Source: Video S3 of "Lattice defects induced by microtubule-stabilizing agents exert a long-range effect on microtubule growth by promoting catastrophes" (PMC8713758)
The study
The authors grow microtubules from purified tubulin on glass, without cells, and film them by TIRF microscopy. They use microtubule-stabilising drugs to make persistent defects in the microtubule wall and ask whether such defects influence the growing plus end. Drug-accumulation sites where shrinking microtubules repeatedly resume growth are called stable rescue sites (SRS).

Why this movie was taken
It belongs to a set of laser-cutting experiments in which the cut is placed at different positions relative to the SRS. Here a 532 nm pulsed laser cuts between the seed and the SRS. Microtubules grow from stabilised GMPCPP seeds with 15 µM tubulin (3% rhodamine-labelled), 20 nM mCherry-EB3, which marks growing ends, and 100 nM Fchitax-3, a fluorescent taxane. Rhodamine-tubulin and mCherry-EB3 share one channel (red); green is most likely Fchitax-3. Imaging and cutting bleach existing tubulin, so newly added tubulin looks brighter. The detached piece is not anchored, but methylcellulose helps keep it near the glass. Labels: # seed, + plus end, ! cut site, SRS. A before-ablation frame comes first; later frames carry a clock in seconds, reading 143.2 s in the last. Frame interval not known. Scale bar 2 µm.

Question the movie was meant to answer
How do the microtubule pieces, and especially the plus end of the detached piece, behave after a cut at this position?

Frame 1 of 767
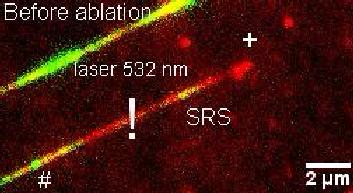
A single dynamic microtubule extends from its stabilised GMPCPP seed (#) to a free plus end. It normally elongates by adding GTP-tubulin, which hydrolyses its GTP after incorporation, leaving a GDP lattice held together by a nucleotide-dependent cap. EB3 recognises that cap region, and its loss leads to catastrophe and shrinkage. The bright accumulation at the tip probably contains an EB3 comet, suggesting that this end is growing, but one frame cannot show elongation, rhodamine-tubulin shares the channel, and the signal is two-lobed, so a particle stuck to the glass may add to it.

About 3 µm behind the tip, Fchitax-3 is concentrated in a patch roughly 1 µm long, the SRS, while the lattice on either side carries little drug. Such local accumulation probably marks a lattice defect where taxane has bound and stabilised the wall. Fchitax-3 also labels the seed region and much of a neighbouring microtubule.

The lattice is still continuous at the marked cut, roughly 2.5 µm on the seed side of the SRS. Cutting there will leave the SRS on the detached piece, still joined to the original plus end but no longer to the seed. The test is whether that plus end behaves differently once the SRS has lost its link to the seed, and how the newly exposed ends fare.

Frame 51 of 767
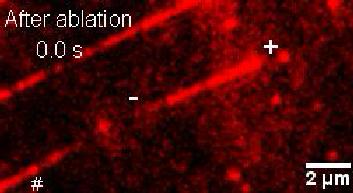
The laser has severed the lattice, leaving a seed-anchored stub and a detached piece that keeps the original plus end and, by position, the SRS; Fchitax-3 is not displayed here. The cut exposes a new plus end on the stub and a new minus end on the piece, both probably GDP lattice without a cap.

The stub fades out about 3 µm or more short of the piece's near end, inside the stretch around the seed that carried much Fchitax-3. This fits rapid loss of uncapped lattice back to drug-bound, more stable lattice. The piece remains visible, faintly at its near end, consistent with a more stable minus end, though laser bleaching could exaggerate the gap. A faint patch of tubulin/EB3 material sits in the gap.

The view is displaced by about 2 µm along the microtubule relative to the picture before the cut, as fixed particles on the glass show. Measured against those particles, the original plus end now lies about 1 µm nearer the seed than before, so it probably shortened somewhat in the unrecorded interval, although bending of the loose piece is possible. The boundary where the brighter distal lattice begins has not moved along the glass, so the whole piece did not slide. The compact spot just beyond the tip is one of these glass particles.

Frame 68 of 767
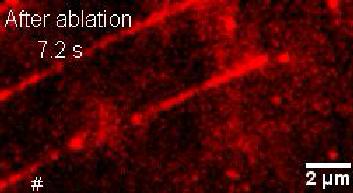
Both ends of the detached piece have survived the first 7 s: neither is undergoing catastrophic shrinkage. The original plus end gains about 0.3 µm within the first second, then holds its position. Such a small early shift could be sway of this unanchored piece, so sustained growth is not yet shown.

The minus end becomes visible about 0.5 µm closer to the stub, unevenly, and carries a bright spot by 7.2 s. With the plus end nearly fixed, sliding of the whole piece cannot easily explain this. Slow minus-end growth with EB3 is possible, but the rate would be high for a minus end, so a loose end settling back toward the glass may contribute.

The stub has no clear net length change, and its brief dimming around 2.4–3.2 s reverses too quickly to be shrinkage and regrowth. Its tip brightens by 5.6–7.2 s, perhaps because EB3 is binding fresh GTP-tubulin as a new cap forms. That would mean depolymerisation had stopped at this drug-rich lattice and growth was restarting.

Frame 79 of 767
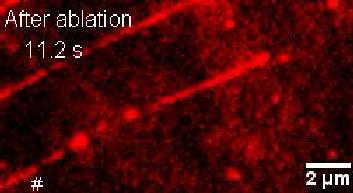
The stub looks increasingly like a microtubule restarting growth: its tip spot enlarges and brightens over these 4 s, as expected if EB3 is loading onto a new GTP cap. Its front advances only about 0.2 µm, near the limit of its flicker, but that corresponds to roughly 3 µm/min, a normal plus-end growth rate.

The detached piece is still stable. Its plus end shows no net movement; a catastrophe at typical in vitro speeds would have removed a micron or more. The separate spot just beyond it keeps a fixed place and belongs to the glass. The link between the two comes and goes, probably as the flexible tip sways toward the particle and away again, so it should not be read as growth and loss.

The minus-end spot moves about 0.4 µm or more away from the stub by 9.6 s, then about 0.6 µm back toward it by 11.2 s, most within one 0.8 s step. That is too fast for assembly, so the earlier apparent gain was probably largely sway of an unanchored end. A smeared signal in the gap sharpens into a small spot, possibly a mobile tubulin fragment or aggregate settling near the glass.

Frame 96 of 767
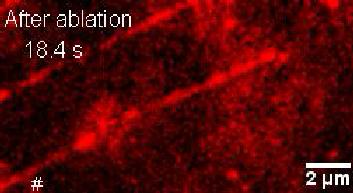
The stub is growing from its seed again, while the detached piece neither grows nor shrinks measurably. The stub's EB3/tubulin-rich tip advances about 0.4 µm toward the piece, at a fairly even pace, and lattice behind it looks more continuous. This is roughly 3.5 µm/min, a plausible rate for plus-end growth with EB3, and it continues the slow advance of the previous seconds, so it is more than tip flicker.

The detached plus end has not catastrophed, but it shows no convincing advance either. The distal spot, a particle on the glass, stays put for 7 s, while the end of the lattice repeatedly fades just short of it or reaches it. This to-and-fro is faster than assembly and fits sway of a loose, flexible tip.

The minus-end spot wavers around one position and dims, so neither disassembly nor growth is evident there. The spot in the gap did not settle: it spreads into a shifting haze, perhaps loose tubulin debris or a flexible end flicking through the illuminated layer.

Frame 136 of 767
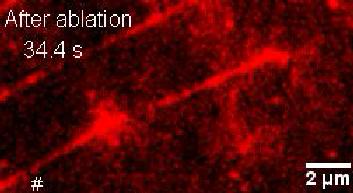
The seed-anchored stub keeps growing until it runs into tubulin/EB3 material in the gap, and the detached piece still does not catastrophe. The stub's tip continues at about the same few µm/min until about 23 s, strengthening the case for rescue and a new GTP cap. It then meets the haze in the gap. Within about 5 s the tip, the haze and the spot at the piece's minus end have merged into one broad mass whose far edge stops moving. That sudden forward reach is too fast for assembly and reflects the merging. A frayed, drug-stabilised end is possible but unproven.

Because the minus-end spot disappears into this mass, the piece's minus end may now lie at it. The first micron of lattice beyond the mass is only faint, so the exact boundary is hidden, and the rest of the piece shows no clear loss.

At the far end, the lattice front flickers between stopping short of the glass particle and reaching it. From about 30 s it stays joined and by 34 s lies at the particle's outer side, perhaps 0.5 µm beyond where it started. This may be the beginning of slow plus-end growth, but the gain is little larger than the tip's sway.

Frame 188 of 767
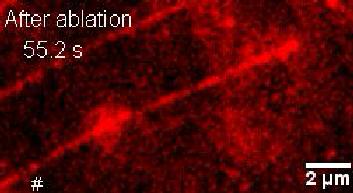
The detached piece's plus end is now growing. Its front gains about 0.9 µm over these 21 s, averaging 2.5–3 µm/min, with most of the advance after about 44 s, and it keeps what it gains. That is a plausible speed for tubulin assembly with EB3, and the bright tip segment, probably fresh tubulin plus EB3, lengthens with it. The hooked shape of the tip before 44 s comes from the end lying beside the fixed glass particle. As the tip grows past, the particle remains behind as a bump on the side of the lattice, which is further evidence that the microtubule itself has moved on. There is still no catastrophe, despite the lost link to the seed.

The stub has stalled: its splayed tip tightens and spreads but does not advance over 21 s, unlike a freely growing EB3 comet. An aggregate or frayed end may be blocking it. The lattice next to the mass stays faint with no lasting change, so neither minus-end growth nor rejoining is evident.

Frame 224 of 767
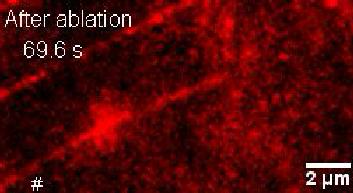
The detached piece's original plus end has now undergone catastrophe. Its growth slowed after about 55 s and the tip paused for several seconds, gaining hardly 0.1 µm by 65 s. Between 65.6 and 69.6 s it then lost about 3.7 µm, including nearly all of its bright distal stretch. This fits loss of the GTP/EB3 cap followed by protofilaments peeling from unstable GDP lattice. The implied rate is about 0.9 µm/s. That is fast, but the detached piece in the study's drug-free control movie shrinks at about 1 µm/s too, so disassembly is the likely explanation rather than a segment lifting out of the illuminated layer. The front recedes through intermediate positions frame by frame, as peeling should.

Once the fixed glass particles are used to align this view with the picture before the cut, the new end lies within the former Fchitax-3 patch, the SRS. The test is now imminent: it may stop and regrow there, though no rescue is visible yet.

The stub's splayed tip still does not advance. The brief plus and minus labels place both cut ends at this mass; overlap hides the exact boundary.

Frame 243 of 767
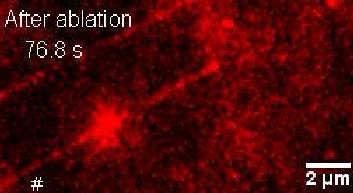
The detached piece's plus end has stopped shrinking, probably because depolymerisation ran into the drug-stabilised SRS. After losing about 3.7 µm in roughly 4 s, the end draws back only another 0.2–0.4 µm by 72.8 s, then stays near that position. The lost distal lattice never reappears over these 7 s, which supports real disassembly over a segment lifting out of the illuminated layer. Aligned by fixed glass particles, the arrested end lies in the seed-side half of the former Fchitax-3 patch, within a few tenths of a micron. It also lies close to the older boundary between dim and bright lattice, perhaps because the microtubule had regrown from this site before. The patch is not displayed now, so its persistence is inferred.

A compact bright spot occupies the tip at 76.0 and 76.8 s. This could be EB3 binding a new GTP cap as rescue begins, though similar brightening at 71–73 s faded at 74.4 s. No regrowth is measurable yet; the sideways swing of about 0.6 µm in the last frame fits a loose piece pivoting. The arrest suggests that the SRS can halt shrinkage without a lattice connection to the seed.

The stub's mass becomes rounder without advancing.

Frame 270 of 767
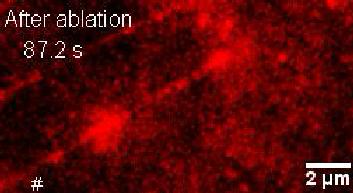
The detached piece is probably being rescued: its plus end stays stable at the arrest point and appears to be slowly adding tubulin again. The tip signal remains compact until about 80.8 s, then brightens and lengthens outward along the microtubule axis, its front gaining roughly 0.5 µm by 85.6 s while its rear stays near the arrest point. Fresh, unbleached tubulin and EB3 on a re-forming GTP cap would give this pattern and a plausible speed of about 3 µm/min. Unlike the earlier brightening that faded, this signal builds for several seconds. At 87.2 s it spreads into haze, but the stub blurs too, so focus loss probably contributes and no extra growth should be read from it.

If growth continues, the SRS, still placed only by position, would support rescue without a lattice link to the seed. The stub's mass does not advance, and the piece's minus end shows no loss beyond flicker.

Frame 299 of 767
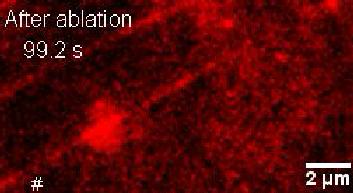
The detached piece's plus end did not sustain its regrowth and now appears to be losing its cap again. From 89.6 to 95.2 s the tubulin/EB3-rich tip stays bright but its front gains nothing clear beyond its earlier reach, so the rescue I inferred was at best a brief growth phase followed by a pause. The tip signal then draws back, narrows and dims at 96–97 s and is gone by 99.2 s, when only thin, faint lattice remains and the visible end lies about 1 µm further back.

EB3 loss followed by a short shrinkage is the likely explanation, though this loose tip could also have lifted from the glass. The end is now within about 0.3 µm of where the first shrinkage stopped. A second arrest there would fit persistent stabilisation by the SRS, still located only by position, but no new regrowth is visible yet.

The stub's mass changes shape without advancing, and the piece's minus end shows no sustained loss.

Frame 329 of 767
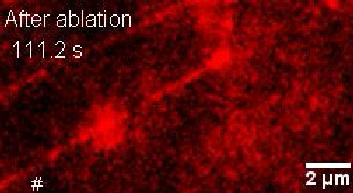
The detached piece's plus end has stopped shrinking a second time and is being rescued again. The thin, capless end holds its position from 99.2 to about 103 s. A compact tip signal then appears at 104.8 s close to that end, brightens through 107.2 s and, after a blurred moment at 109.6 s, is still strong at 111.2 s. Its centre moves little, but its front gains about 0.5–0.7 µm while its rear stays at the arrest point. Part of this is the spot simply becoming brighter and broader, yet it fits cap re-formation with EB3 and the first addition of fresh tubulin. Haze linking the tip to material near the neighbouring microtubule means a loose aggregate could contribute.

The two arrests lie within about 0.3 µm of each other and inside the position of the former Fchitax-3 patch. That suggests a persistent stabilising site, fitting an SRS that works without a link to the seed, though the patch itself is still not displayed.

The minus end seems to touch the stub's mass from 101.6 to 107.2 s, but the gap returns, so neither rejoining nor loss is evident. The stub does not advance.

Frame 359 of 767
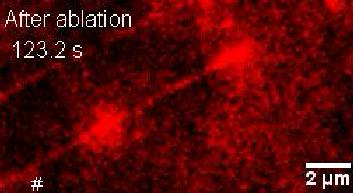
The detached piece's plus end is now regrowing, which makes the second rescue convincing. The tubulin/EB3-rich tip segment lengthens outward along the microtubule axis: its front gains roughly 0.7 µm in 12 s while its rear stays near the arrest point. Lattice built from fresh, unbleached tubulin should look like this, since it stays where it was assembled, whereas EB3 alone would travel with the tip. The average, about 3 µm/min, is close to the speed this same end showed before its catastrophe and to the stub's early regrowth, so ordinary plus-end assembly with EB3 can explain it. A short hesitation near 116–118 s is within the uncertainty from haze around the tip.

Regrowth from near the same place after two shrinkages supports a persistent SRS that can rescue without the seed connection, although Fchitax-3 is still not displayed. The stub's mass does not advance, and the minus end shows only flicker, with no loss.

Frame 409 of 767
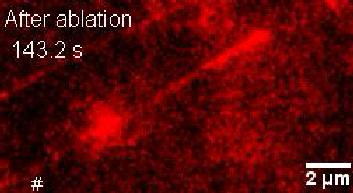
The detached piece's plus end keeps regrowing, so the second rescue has become sustained elongation. Its bright segment gains another 1 µm in 20 s, roughly 3 µm/min, while the rear stays near the arrest point. The advance is uneven: little happens until about 128–130 s, most of the gain comes by 135 s, and a few tenths of a micron follow; sway of the loose tip probably adds to the unevenness. The broad haze also sharpens into a narrow, straight rod about 3 µm long, as expected for new lattice of unbleached tubulin, with EB3 probably adding to the brighter tip, rather than for an aggregate.

The plus end has now rebuilt about 2.7 µm, roughly 70% of the 3.7 µm that the first catastrophe removed. This strengthens the case that the SRS, still located only by position, can rescue a plus end disconnected from its seed.

The lattice near the minus end is thin and flickers, but its average signal is no weaker than in earlier intervals, so no lasting minus-end loss is evident. The stub's mass does not advance.

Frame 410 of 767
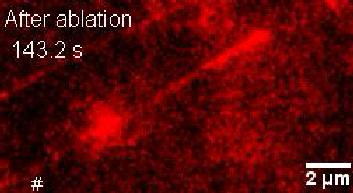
The microtubules show no change here: the clock still reads 143.2 s and both pieces look identical, so this is a repeat of the same moment, not evidence that the plus end has paused. The last recorded state is therefore a detached piece still carrying its regrown, tubulin/EB3-rich plus-end segment, with no further catastrophe seen, a minus end without measurable lasting loss, and a seed-side stub ending in a mass that has not advanced.

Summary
A dynamic microtubule grows by adding GTP-tubulin behind an EB3-binding cap, and shrinks once the cap is lost. Before the cut, Fchitax-3 marks an SRS about 3 µm behind the plus end. The laser then leaves a seed-anchored stub and a detached piece. The stub, probably shortened back to drug-rich lattice, regrew from about 5 s at roughly 3.5 µm/min for just over 1 µm, met tubulin/EB3 material in the gap at about 23 s, and stalled in a broad mass by 28 s. The detached plus end held its length at first, then grew to about 1.5 µm beyond its early position by 60 s, mostly at 2.5–3 µm/min, and paused. It underwent catastrophe between 65.6 and 69.6 s, losing about 3.7 µm, and stopped at the SRS position by about 73 s. Brief regrowth of 0.5 µm or more followed at 81–86 s, and a probable second shrinkage of about 1 µm around 96–99 s. A second arrest within about 0.3 µm of the first gave a new bright tip from 104.8 s, which elongated at about 3 µm/min into a straight segment about 3 µm long by 143.2 s. The detached minus end showed no measurable lasting loss.

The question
The detached plus end survived the cut, grew, later shrank, stopped at the SRS and regrew, so rescue there probably does not need a lattice link to the seed. Its two catastrophes show equally that a plus end beyond a detached SRS is not protected from losing its cap. The stub resumed limited growth, then stalled. The movie answers this partly. Frame 1 locates the SRS, frames 188–243 show catastrophe and arrest, and frames 299–410 show the second arrest and sustained regrowth. The view shifts by about 2 µm between the picture before the cut and the later frames; aligned by fixed glass particles, both arrests fall within a few tenths of a micron of the Fchitax-3 patch, although the drug is not displayed after the cut. In the study's drug-free control movie, the detached plus end grew for about 95 s after its cut, then shrank by several microns without any stop, which favours a role for the SRS here. Each condition is one microtubule, so spontaneous rescue cannot be excluded.

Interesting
First, the detached plus end hesitated before lasting rescue: growth at 81–86 s failed, and only the second attempt persisted. The SRS may stop shrinkage reliably while cap rebuilding remains chancy. In the companion movie cut within the SRS, the stub's new plus end likewise starts growing three times from nearly one place and fails after less than about a micron. I am moderately sure of the sequence, less of the cause. Separately coloured EB3 and tubulin, with many events timed, would test it.

Second, the stub's tip merged into a large mass that stopped advancing. It could be a frayed, taxane-stabilised end that keeps binding tubulin and EB3, or an aggregate from laser damage. A similar mass forms near the cut in the other drug movie, while in the drug-free control only a faint haze appears and the stub regrows several microns, so drug may contribute. I am sure of the stall but not of the structure. Electron microscopy of cut ends, and more cuts without taxane, would separate these.

Third, the exposed minus end persisted for over two minutes. The control's severed minus end also lasts for about 100 s without drug, so drug is not needed for this. Confidence is moderate, because the mass, fading and tip sway obscure the end. Speckle-labelled lattice, with and without Fchitax-3, would measure true loss.

